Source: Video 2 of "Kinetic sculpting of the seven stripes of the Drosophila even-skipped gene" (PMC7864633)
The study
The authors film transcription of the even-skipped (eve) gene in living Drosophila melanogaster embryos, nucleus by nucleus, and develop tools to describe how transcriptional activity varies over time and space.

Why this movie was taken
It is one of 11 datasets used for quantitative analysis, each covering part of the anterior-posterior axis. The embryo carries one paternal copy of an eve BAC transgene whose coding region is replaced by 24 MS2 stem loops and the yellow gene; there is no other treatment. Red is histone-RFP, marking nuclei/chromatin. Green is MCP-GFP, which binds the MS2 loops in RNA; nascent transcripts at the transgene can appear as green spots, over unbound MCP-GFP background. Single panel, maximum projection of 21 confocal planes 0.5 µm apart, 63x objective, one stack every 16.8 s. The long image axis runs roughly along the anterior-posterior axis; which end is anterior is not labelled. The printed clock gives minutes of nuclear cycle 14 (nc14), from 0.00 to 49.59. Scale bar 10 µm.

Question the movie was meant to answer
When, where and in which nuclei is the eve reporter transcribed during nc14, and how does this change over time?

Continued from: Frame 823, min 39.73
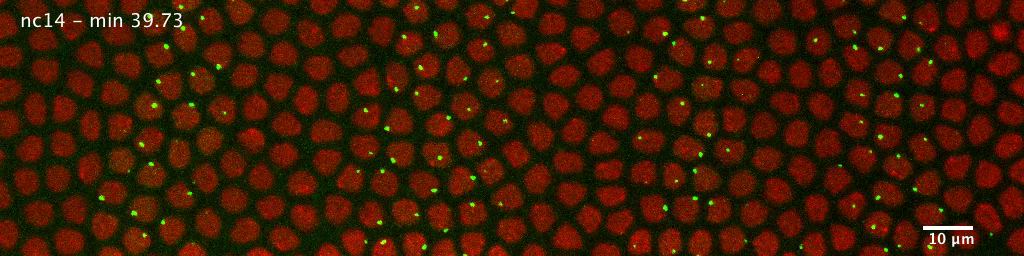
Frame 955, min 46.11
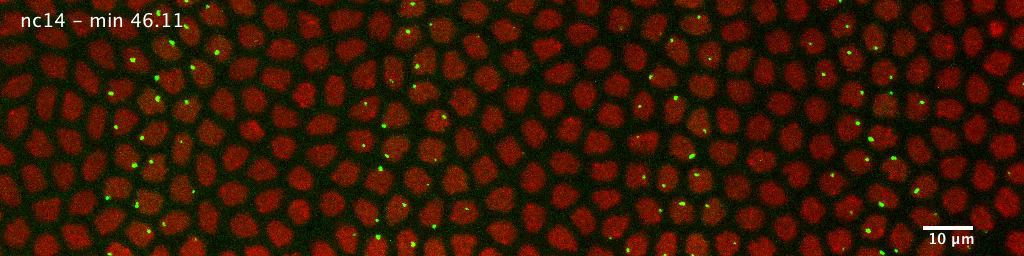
The eve stripes keep refining, and on the mid-field stripe's later-dividing flank promoters go silent one by one, through a last round of irregular bursts. One strongly active nucleus dims by min 42.92 and is dark from 43.79; its neighbour follows about a minute later. Others flicker first: one spot disappears by 41.76, returns by 43.79 and is gone at 46.11, while a nucleus further into the gap fires only around 43–45 min, then almost fades out. Such staggered losses fit repression lowering each promoter's chance of reinitiating, rather than a common stop signal. One bright MCP-GFP spot vanishes within a minute, perhaps because polymerases from a short burst finish together.

The other stripes stay active, so this is local control rather than general shutdown. The outermost stripe gains nuclei on its outer flank, and the fourth gains at least one weak nucleus on its earlier-dividing side. With little net nuclear drift, this supports promoter switching as the main cause of the shift in this interval.

The stripes now also show in the nucleoplasm: active nuclei fill with diffuse MCP-GFP while gap nuclei stay dimmer than their surroundings, and this contrast more than doubles from 39.7 to 46.1 min. Nuclei silent for a few minutes keep an intermediate level, so released MS2 RNA retained in the nucleus is a likely cause; local differences in MCP-GFP import are possible.

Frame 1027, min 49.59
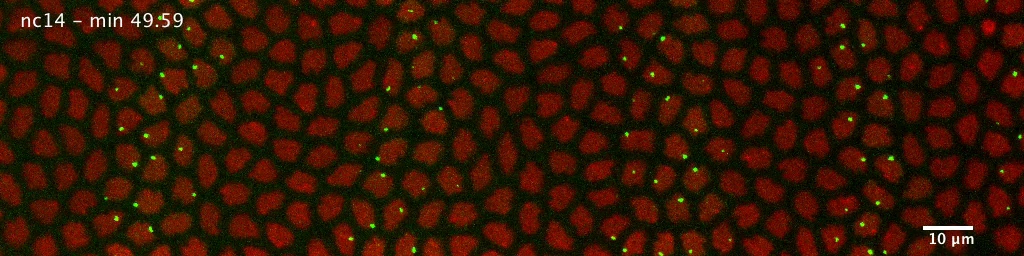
The eve promoters are still being reassigned at the late-dividing end, where the fourth stripe loses its later-dividing flank as nuclei beyond the gap switch on. On that flank, one strongly active nucleus dims steadily from about min 47.5 and is dark by 49.01, as expected when loading stops and polymerases run off. Two neighbours also go dark, one after a brief rise, while another stays bright, so each promoter still stops on its own. Nuclei that have just gone dark keep some diffuse MCP-GFP, consistent with reporter RNA outlasting transcription there.

About 15 µm further out, one nucleus's weak MCP-GFP spot brightens until about 48.4, another's appears at 47.85 and strengthens, and two fainter ones follow. This may be the near edge of a fifth stripe, though a few edge bursts cannot settle that. Nuclei move only 1–1.5 µm, so switching again dominates.

The other stripes persist, narrow and incompletely filled. Nuclear outlines become more angular, perhaps from tighter packing during cellularization, although membranes are unlabelled.

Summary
In this syncytial embryo, nuclei sharing one cytoplasm finish division 13 in an anaphase wave (0–0.9 min), then decondense their chromatin. The eve reporter restarts at about 2.6 min in isolated nuclei. From about 4.6 to 5.5 min active nuclei rise from about 10 to 55, and by 8.7–10.4 min activity is broad, strongest 35–90 µm from the earlier-dividing end. Individual MCP-GFP spots then rise, vanish and return out of phase with neighbours, as expected when polymerase loading starts, stops and resumes. From about 21 min, losses in some regions and gains in others break this activity into patches, and by 27 min into four bands. Nuclei move only about 3 µm, all together, as the bands form, so local promoter control, not cell sorting, makes the stripes. The bands then narrow and move toward the earlier-dividing end until 49.59 min, partly because promoters switch and partly because nuclei drift; a possible fifth edge appears. Late on, stripe nuclei also fill with diffuse MCP-GFP, probably bound to released reporter RNA. From other work, stripe enhancers reading activators and gap repressors make the stripes; none is imaged here.

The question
The movie answers this partly, but clearly for this reporter and region. Transcription is undetectable through mitosis, begins sparsely at 2.6–4.06 min, and is broad but patchy by 10.44. It is concentrated in four bands at 27.26; at 49.59 these are narrower, displaced and incompletely filled, with a possible fifth. Nuclei between bands mostly fall silent, while those inside still switch individually. Frames 4.06, 10.44, 27.26 and 49.59 show the sequence. The movie alone cannot identify stripe numbers, the responsible enhancers or regulators; the authors' companion animations colour these bands as the four most anterior stripes, which makes the earlier-dividing end anterior. A missing spot may mean activity below detection, and burst parameters need quantified traces. It is also one embryo.

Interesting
1. Between 27.26 and 49.59 min the outermost band's centre moves about 7 µm and the other three about 19–23 µm toward the earlier-dividing end. Nuclear drift supplies about 4, 8, 10 and 11 µm of this, from outermost to fourth band, so the pattern moves across nuclei by about 3 µm in the outermost and 8–14 µm (one to two nuclei) in the others, mostly by losses on the later-dividing flank. In other work, nuclear flow and anterior expression flow contribute similarly to stripe movement [PMC1794437], and the Krüppel domain shifts anteriorly [PMC10948998]. Confidence: high for the shift, moderate for the cause. Test: track nuclei while imaging live-tagged Krüppel, Knirps or Giant.

2. Stripe-flank promoters shut down one by one, some flickering first (41.8–46.1 min). Repression may lower the chance of reinitiating rather than impose a common stop. Confidence: moderate, since weak spots can escape detection. Test: fit bursting models to traces, and acutely remove a repressor by optogenetics.

3. After mitosis, mid-field nuclei flow about 13 µm toward the earlier-dividing end, then reverse from about 3.5 min and return a similar distance by 5.5 min; the late-dividing end moves only about 4–5 µm each way. Collective nuclear displacement along the long axis after anaphase is known from other embryos [PMC3813724]; cortical recoil or cytoplasmic flow may drive it. Confidence: high for uneven movement, low for mechanism. Test: image myosin and microtubules, track yolk or cytoplasmic particles, and inhibit Rho kinase.

